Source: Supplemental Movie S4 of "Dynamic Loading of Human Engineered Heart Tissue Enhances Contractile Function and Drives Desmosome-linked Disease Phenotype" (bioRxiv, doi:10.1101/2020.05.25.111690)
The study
The authors cast human stem cell-derived cardiomyocytes (90%) and healthy-donor cardiac fibroblasts (10%) in collagen/Matrigel around an elastic PDMS strip, and test how mechanical loading affects healthy tissues and tissues from a patient with arrhythmogenic cardiomyopathy carrying desmoplakin mutations (DSPmut).

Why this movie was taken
It compares a control with a DSPmut tissue in the contractility assay. Tissues are filmed out of their wells through a stereomicroscope in warm Tyrode's solution (about 37 °C). One end of the strip is held in a PDMS block and the other is free; shortening of the tissue bends the strip. Greyscale, no fluorescent marker. Top panel: Control; bottom panel: DSPmut, blank in the first frame and filled later. The loading condition is not printed; it is probably the thicker strip (about 260 µm, '8x') with unconstrained culture from day 14 to 28, but this is unsure. Frame interval not given. Scale bar length not stated for the movie (2.5 mm in the matching figure).

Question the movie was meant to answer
How do the control and DSPmut tissues compare in length, shape and movement as they beat against the strip?

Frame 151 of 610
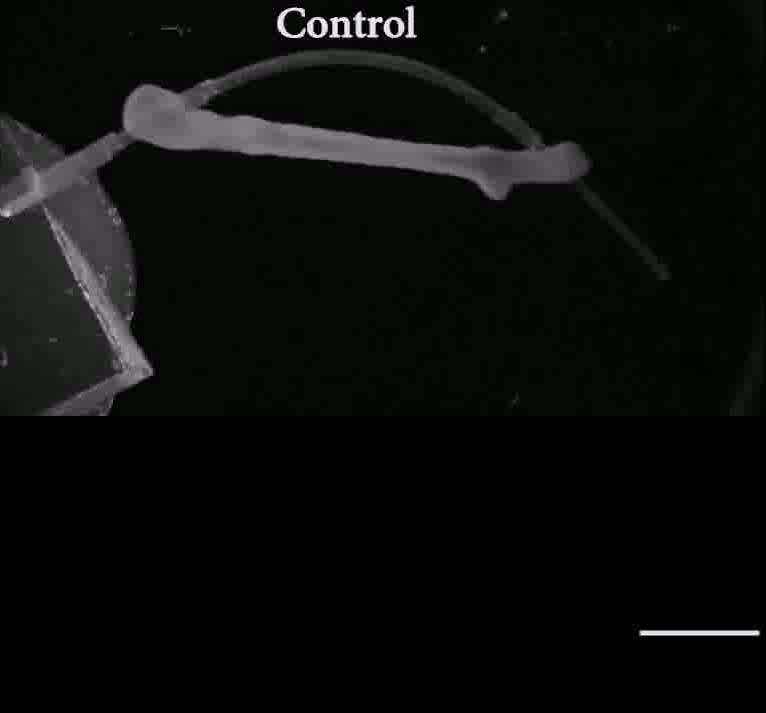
The control tissue is a small strand of engineered human heart muscle, and it already holds its elastic strip in a pronounced bow. Cardiomyocytes supply the active force: with each beat, calcium release drives actomyosin sliding in their sarcomeres, and cell-cell junctions pass that pull along the strand. Fibroblasts compact and remodel the collagen, adding passive tension. The bent PDMS pushes back, stretching the muscle as it relaxes (preload) and resisting it as it shortens (afterload).

The opening title gives the load: control and DSPmut tissues on the stiffer 8x strip, under dynamic loading. Desmoplakin ties desmosomes to the desmin filaments inside cardiomyocytes. The comparison therefore asks whether mutant tissue, under this heavier load, keeps its length and still moves the strip.

Here the control spans the arc as a straight, taut chord, with thickened ends gripping the strip, one near the PDMS block and the other short of the free tip. It is continuous and fairly even in width, apart from a small bulge near the free end, so its cells and matrix are bearing tension together without obvious thinning. Much of this bend is probably resting tension built up during culture, but one frame cannot separate that from active contraction or show whether the tissue is beating. The DSPmut panel is still empty, so no comparison is possible yet.

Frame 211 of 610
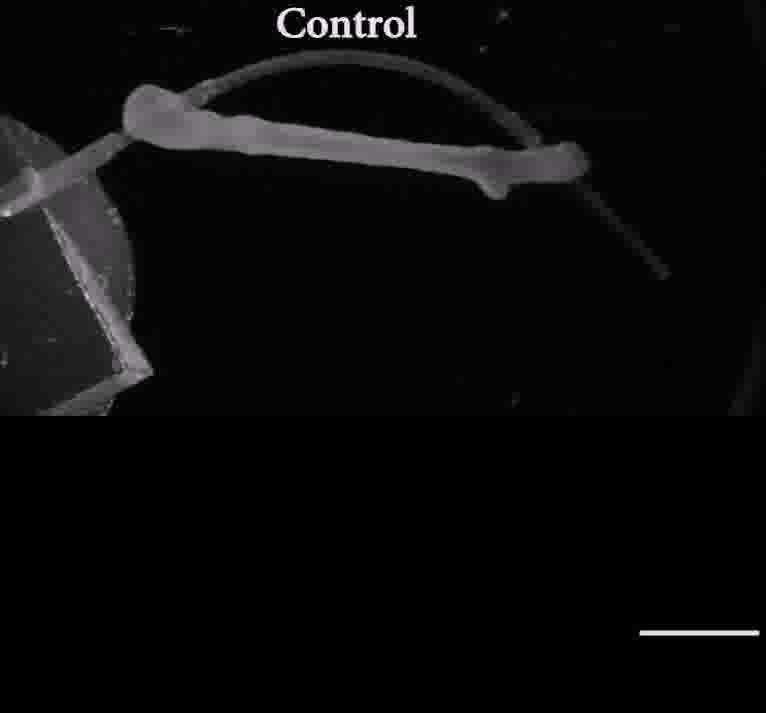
The control tissue fires one full twitch and then relaxes, so it is beating as a single unit. It sits still at its resting length, then within about ten frames pulls its free end toward the anchored end, shortening by roughly a sixth and curling the strip into a tight hook. The strand stays straight and whole at the strongest bend sampled, so force is passing along its length and its ends keep their grip. Such a coordinated pull probably reflects an action potential spreading through gap junctions and releasing calcium in most cardiomyocytes almost together.

Relaxation is slower, still incomplete ten frames later and finished by twenty. Calcium reuptake probably lets cross-bridges detach while the bent strip re-stretches the muscle. The tissue returns to its starting length and holds it, which settles the earlier question: that bow is diastolic tension, with active force added on top. Whether the beat is spontaneous or paced is not shown, and the DSPmut panel is still empty.

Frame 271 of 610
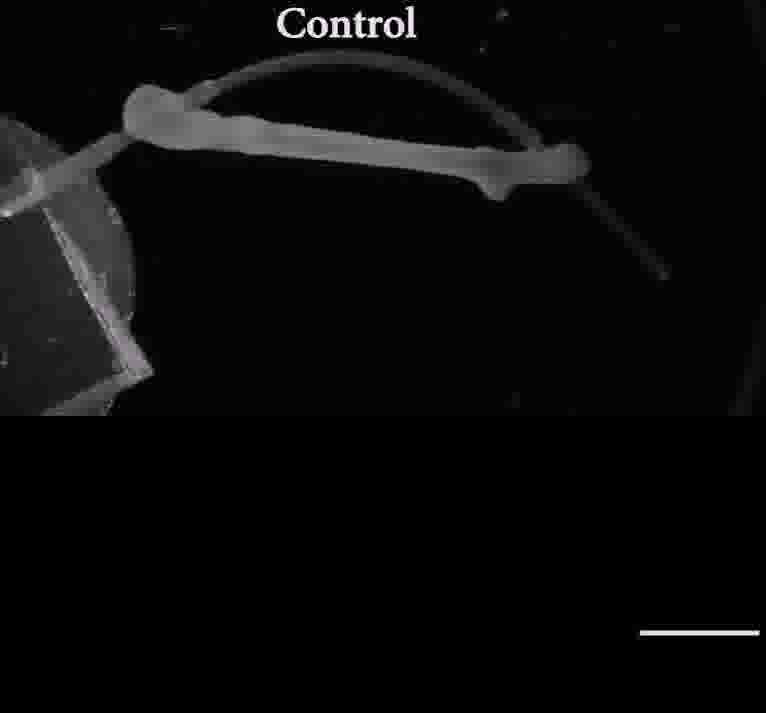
The control tissue beats again with much the same pattern: a quiet diastole for at least twenty frames, a quick pull within the next ten, then a slower release. At the strongest sampled bend, end-to-end length is roughly a seventh below rest, similar to the first beat given the coarse sampling. The tissue is still clearly shortened ten frames later and essentially back at rest after twenty.

The contraction is auxotonic: the more the muscle shortens, the harder the bent strip resists, as with a ventricle ejecting against rising pressure. Both ends keep their grip and the strand returns to its original length and shape, so two large beats leave no visible slippage or lasting stretch. Probably its desmosomes, adherens junctions and matrix carry the load elastically.

No extra twitch appears in the sampled diastole, although two beats cannot establish a regular rhythm. The DSPmut panel remains empty, so this is only the healthy baseline.

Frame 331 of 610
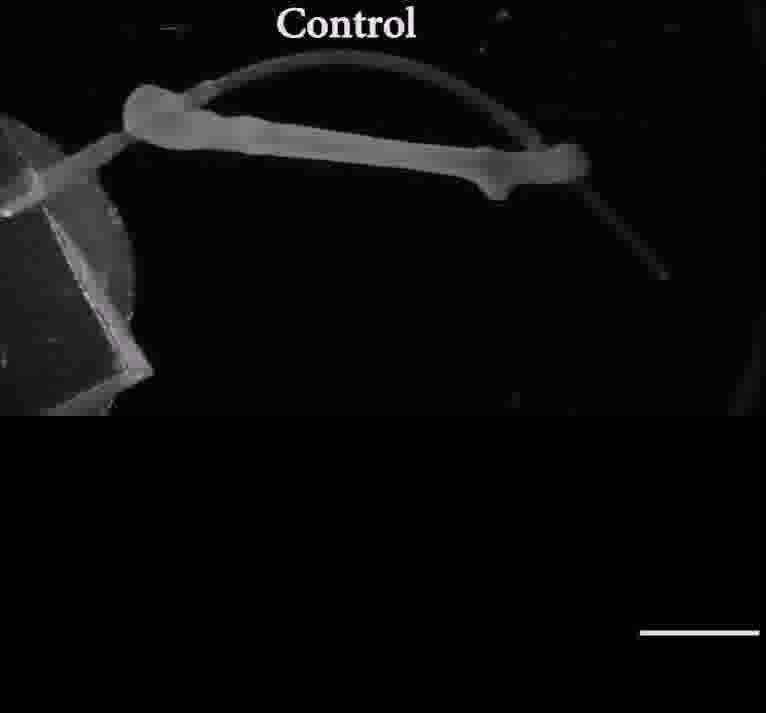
The control tissue completes a third beat as a single, whole-tissue event. After at least ten still frames it is caught strongly shortened, peaking about 15% below rest, then has regained roughly half of that ten frames later and is back at resting length by twenty. This peak comes 48 frames after the second, whereas the second came 64 after the first. That is not safe evidence of an irregular rhythm, because this beat retraces the first almost step for step and may be the same footage replayed.

A slight overshoot stands out as relaxation ends, as it did after both earlier beats: the free end swings just past its resting position, by about a twentieth of its full swing, leaving the strip a little straighter, then settles back. Probably the muscle has let go of most of its active force and the recoiling PDMS, having stored energy from the contraction, carries the tissue outward before passive tension stops it. That fits nearly complete relaxation, not a persistent contracture.

The same resting bow returns, with no visible new thinning or slippage. The DSPmut panel is still blank.

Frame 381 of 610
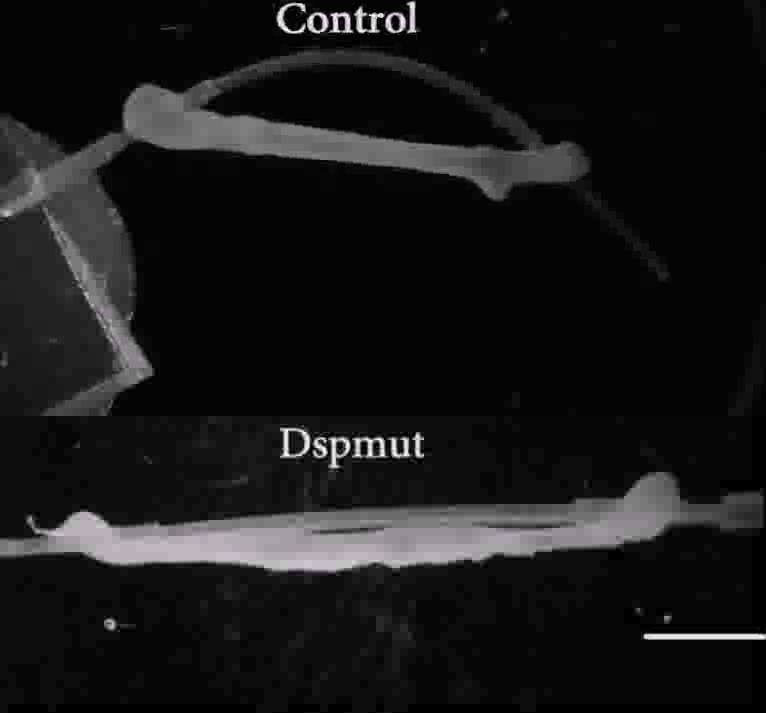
The DSPmut tissue now appears, and it holds its strip almost straight instead of drawing it into a bow. It spans about a third more length than the resting control; the scale bars shown before and after it appears differ by only about 3%, so the panels probably share a scale. It lies close against the PDMS with only narrow slits between them. Both thickened ends still grip and the strand is continuous, so neither has failed outright, but its free edge is uneven. Low resting tension or creep under load probably explains this: poorly anchored desmin could let cell-cell junctions yield to the strip's recoil. Less matrix compaction by fibroblasts could look similar. A stiffer strip is less likely, since the title puts both tissues in the 8x group. One frame cannot show whether it beats.

Before this, the control completes a fourth beat, 64 frames after the third, the same spacing as the first pair. It shortens by about 15%, relaxes more slowly, overshoots slightly and settles. Because the third and fourth beats retrace the first and second, this is probably one two-beat clip shown twice. It supports a repeatable twitch and elastic recoil after near-complete relaxation, but not yet a steady rhythm.

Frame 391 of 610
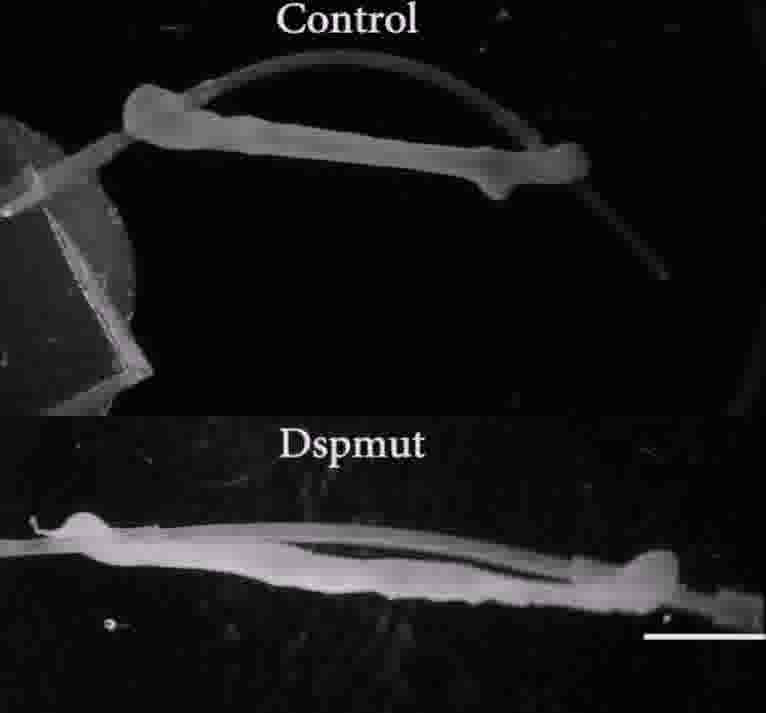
The DSPmut tissue contracts, so despite its mutant desmoplakin its cardiomyocytes still activate and pull together well enough to bend the strip. Its free end starts to move slowly, swings fastest in the middle of the interval and is slowing by the end, much like the force rise of a single twitch. Its anchored end stays put. The narrow slits merge into one longer gap toward the free end as the strip bows away from the muscle, and both ends keep their grip.

The swing is wide, but end-to-end length hardly changes, against roughly a sixth of shortening in the control. Because this strand lies alongside a nearly straight strip, a small shortening on one side is enough to tip the free end. The large movement therefore does not imply control-like shortening. The elongated shape probably reflects lost resting tension or stretched junctions more than failed excitation. Whether this is the peak, and how it relaxes, is not yet visible.

The control stays at its diastolic length.

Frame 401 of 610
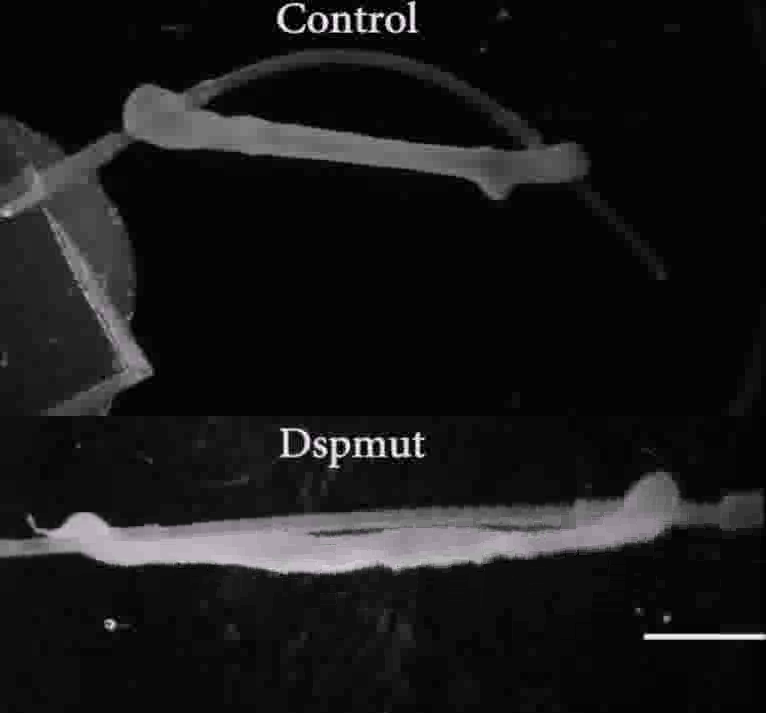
The DSPmut tissue finishes its pull and relaxes: its free end moves a little further at first, peaks about two frames in, then swings back for the rest of the interval. The gap between muscle and strip narrows again into two thin slits as the strip straightens. Its cardiomyocytes can therefore release force as well as generate it, probably through calcium reuptake and cross-bridge detachment while the bent PDMS recoils.

The return has not visibly slowed by the end, so rest may not yet be reached, and slight overshoot remains possible. Peak and return come without obvious change in end-to-end length, which supports the earlier point that this strand swings widely with little shortening. Both grips hold and the strand stays continuous. The mutant's elongated, nearly straight shape therefore reappears between beats, consistent with low diastolic tension or earlier junctional stretch, though weak matrix compaction also remains possible.

The control stays in diastole, holding its bow.

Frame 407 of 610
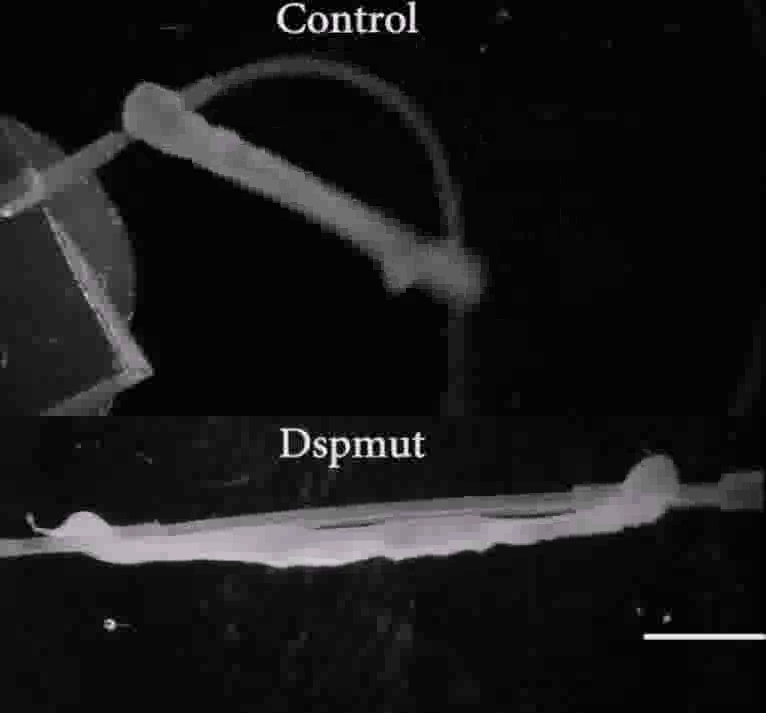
The control tissue fires the fifth beat shown. Within six frames its end-to-end length falls by about a seventh. Most of that shortening comes early, with the fastest pull about two to three frames in. Later the free end keeps swinging inward while the strand shortens little more. Probably calcium rises almost together across the cardiomyocytes, so cross-bridges recruit quickly, then shortening slows as the curling PDMS pushes back harder. Whether this is the peak is not yet visible. The onset comes about 54 frames after the fourth and the movement retraces the first beat, so it is probably replayed footage and adds little about rhythm.

The DSPmut tissue does not stop at rest as it lets go: its free end runs through the position it held before the twitch and about a fifth of its swing beyond, turning near frame 405. Probably most active force is gone, and the recoiling PDMS carries the strand outward until passive tension and fluid drag check it. In proportion this overshoot is larger than the control's. Grip-to-grip length is unchanged, so the beat caused no visible further stretch. The two tissues' opposite phases mean nothing biologically if, as is likely, they were filmed separately.

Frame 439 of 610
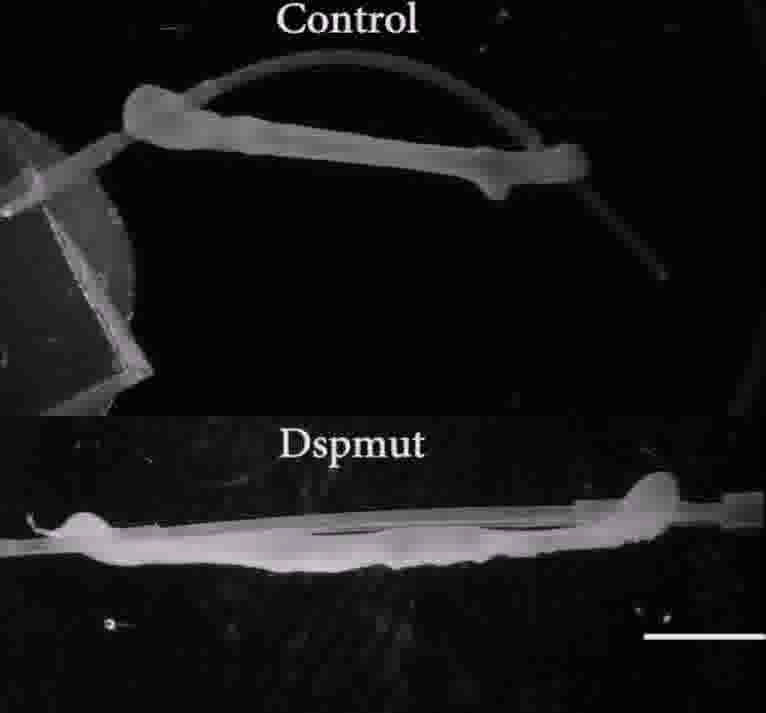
The control tissue completes its fifth beat. It is most shortened about two to four frames in, around 15% below rest, then yields slowly before lengthening fastest over frames 417–421. That slow-then-fast release probably reflects cross-bridges still holding as calcium falls, then detaching while the bent PDMS re-stretches the muscle. The free end again swings slightly past rest, then settles into the usual bow.

The DSPmut tissue has not fired another twitch. From its overshoot the free end returns toward the contraction side, passes its resting place slightly by about frames 415–419, edges back by 427 and then holds still, with end-to-end length unchanged. Each swing is smaller than the last, which is how an elastic strip and strand ring down once the muscle has relaxed. A small rise in active tone is therefore unlikely. The strand must keep some passive tension to pull the strip back from its overshoot, though too little to bow it as the control does, and it remains elongated.

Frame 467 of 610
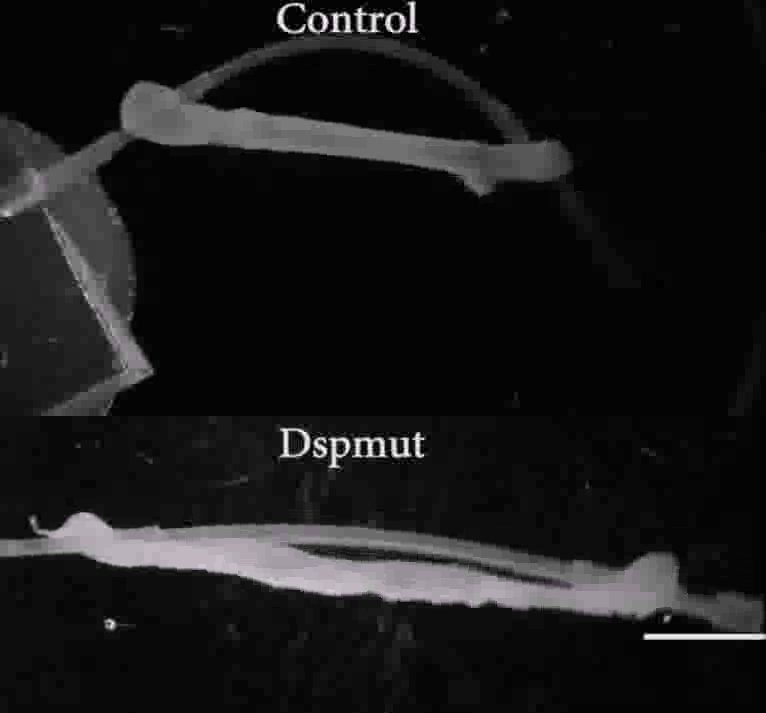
The DSPmut tissue fires a second twitch, so it too has recurring, coordinated activation. It holds still for about twenty frames, then starts pulling between frames 457 and 461. The strip bows off the muscle and the slits widen and join as the free end moves slightly, then swings much faster over the next five frames. This rise begins some 76 frames after the first and repeats its form, with the anchored end still and end-to-end length changing by less than 1%. Its cardiomyocytes still transmit force, but from an elongated, low-tension strand. The long quiet period before this supports elastic settling for the earlier drift, not rising active tone.

The control stays at rest until about frame 465 and is only beginning its sixth beat, shortened by roughly 3%. That onset is 64 frames after the fifth, the same spacing as the first and second beats, which this pair appears to repeat. The mutant's longer interval is a single measurement, and unknown pacing or playback speed prevents calling it slower.

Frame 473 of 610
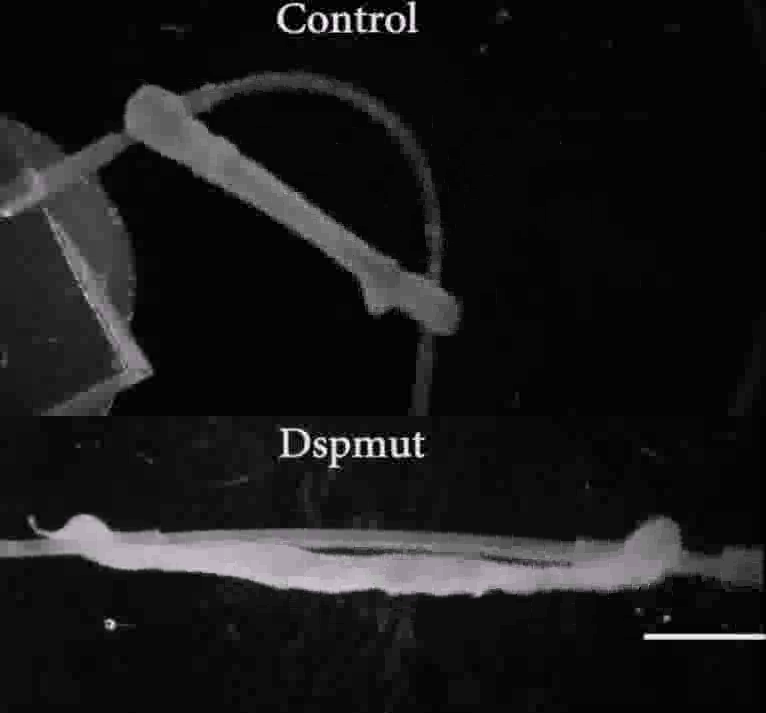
The control tissue drives its sixth beat almost to full shortening: end-to-end length drops about 8% within the first frame or so, then reaches about a seventh below rest by frame 471. After that the free end keeps curling inward while the strand shortens little more. This repeats the fifth beat and fits rapid cross-bridge recruitment slowed by rising strip resistance. Both grips hold, and the strand stays straight.

The DSPmut tissue tops out around frame 468, after a slight further pull, then relaxes. It is already swinging back by 471 and moves fastest by 472, as the recoiling strip narrows the long gap into two slits. Its length barely changes, so the mutant again pulls and lets go without control-like shortening. The similar peaks about 75 frames apart support repeatable activation, and no added stretch is apparent so far.

Both tissues stand still from 472 to 473, probably a repeated movie frame, so this is neither a force plateau nor proof of complete relaxation.

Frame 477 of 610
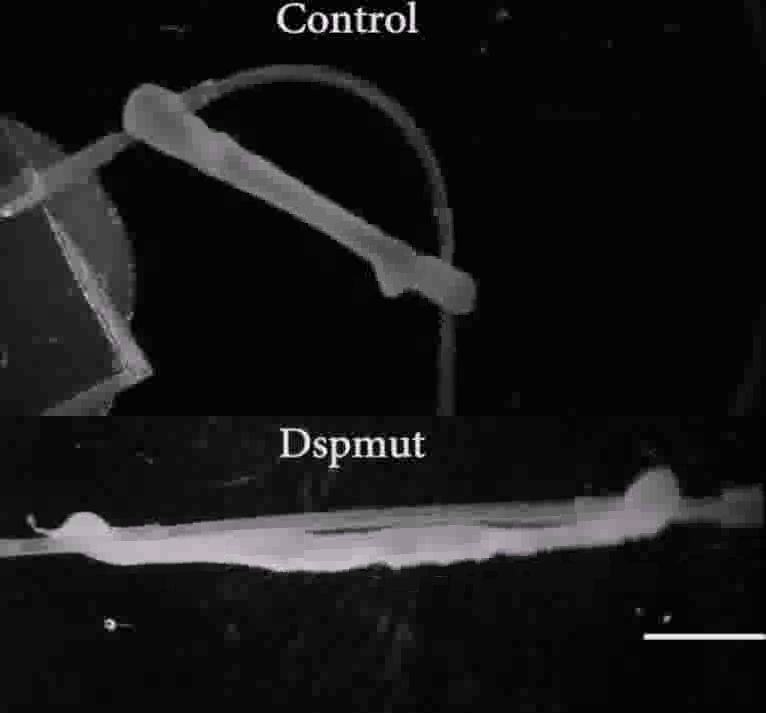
The control tissue passes its sixth peak and begins to relax. Its free end eases outward slowly until about frame 475, then moves faster by 476 as the PDMS arc starts to open. The strand has regained only a small part of its shortening, so much of its active force is probably still present. This repeats the slow-then-fast release of the fifth beat, consistent with cross-bridges holding for a while as calcium falls, then detaching as the strip pulls on them.

The DSPmut tissue is further into relaxation: its free end swings back quickly, the strip loses its remaining bow, and the two slits thin as the muscle settles against it. End-to-end length again hardly changes, so strip recoil re-straightens the mutant strand without visibly stretching it further. Neither tissue moves from 476 to 477, probably another repeated frame, so the mutant may yet swing further and overshoot as it seemed to before.

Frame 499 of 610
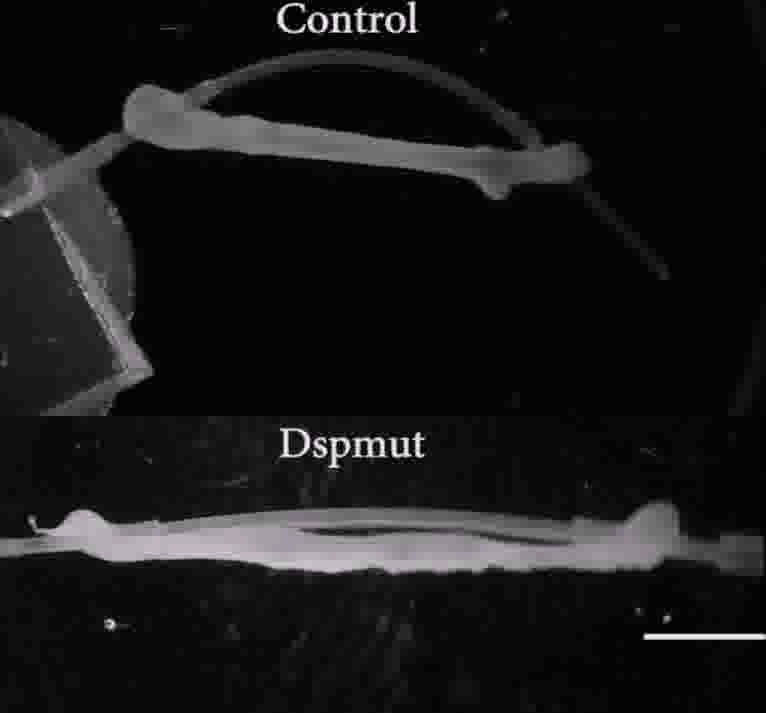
The DSPmut tissue finishes its second relaxation, and then its panel starts over. The free end swings past rest to about frame 481, returns by 489 and is still settling at 491, so the overshoot recurs after a second, separate beat. At 493 it steps abruptly into the pose in which it first appeared at frame 381, and the pull that follows copies the first twitch at a fixed lag of 112 frames. The apparent third twitch, only about 36 frames after the second, is therefore the first one shown again. It is not an early beat, and it says nothing about rhythm or arrhythmia. The one interval actually recorded for the mutant remains about 76 frames. In the replay the strip again bows off the muscle and the slits join, with almost no change in end-to-end length.

The control tissue completes its sixth relaxation, lengthening fastest around frames 483–485, slightly overshooting near 493 and returning to its usual bow. It recovers about 15% of its resting length with both grips intact, consistent with elastic re-lengthening as cross-bridges detach and the strip recoils.

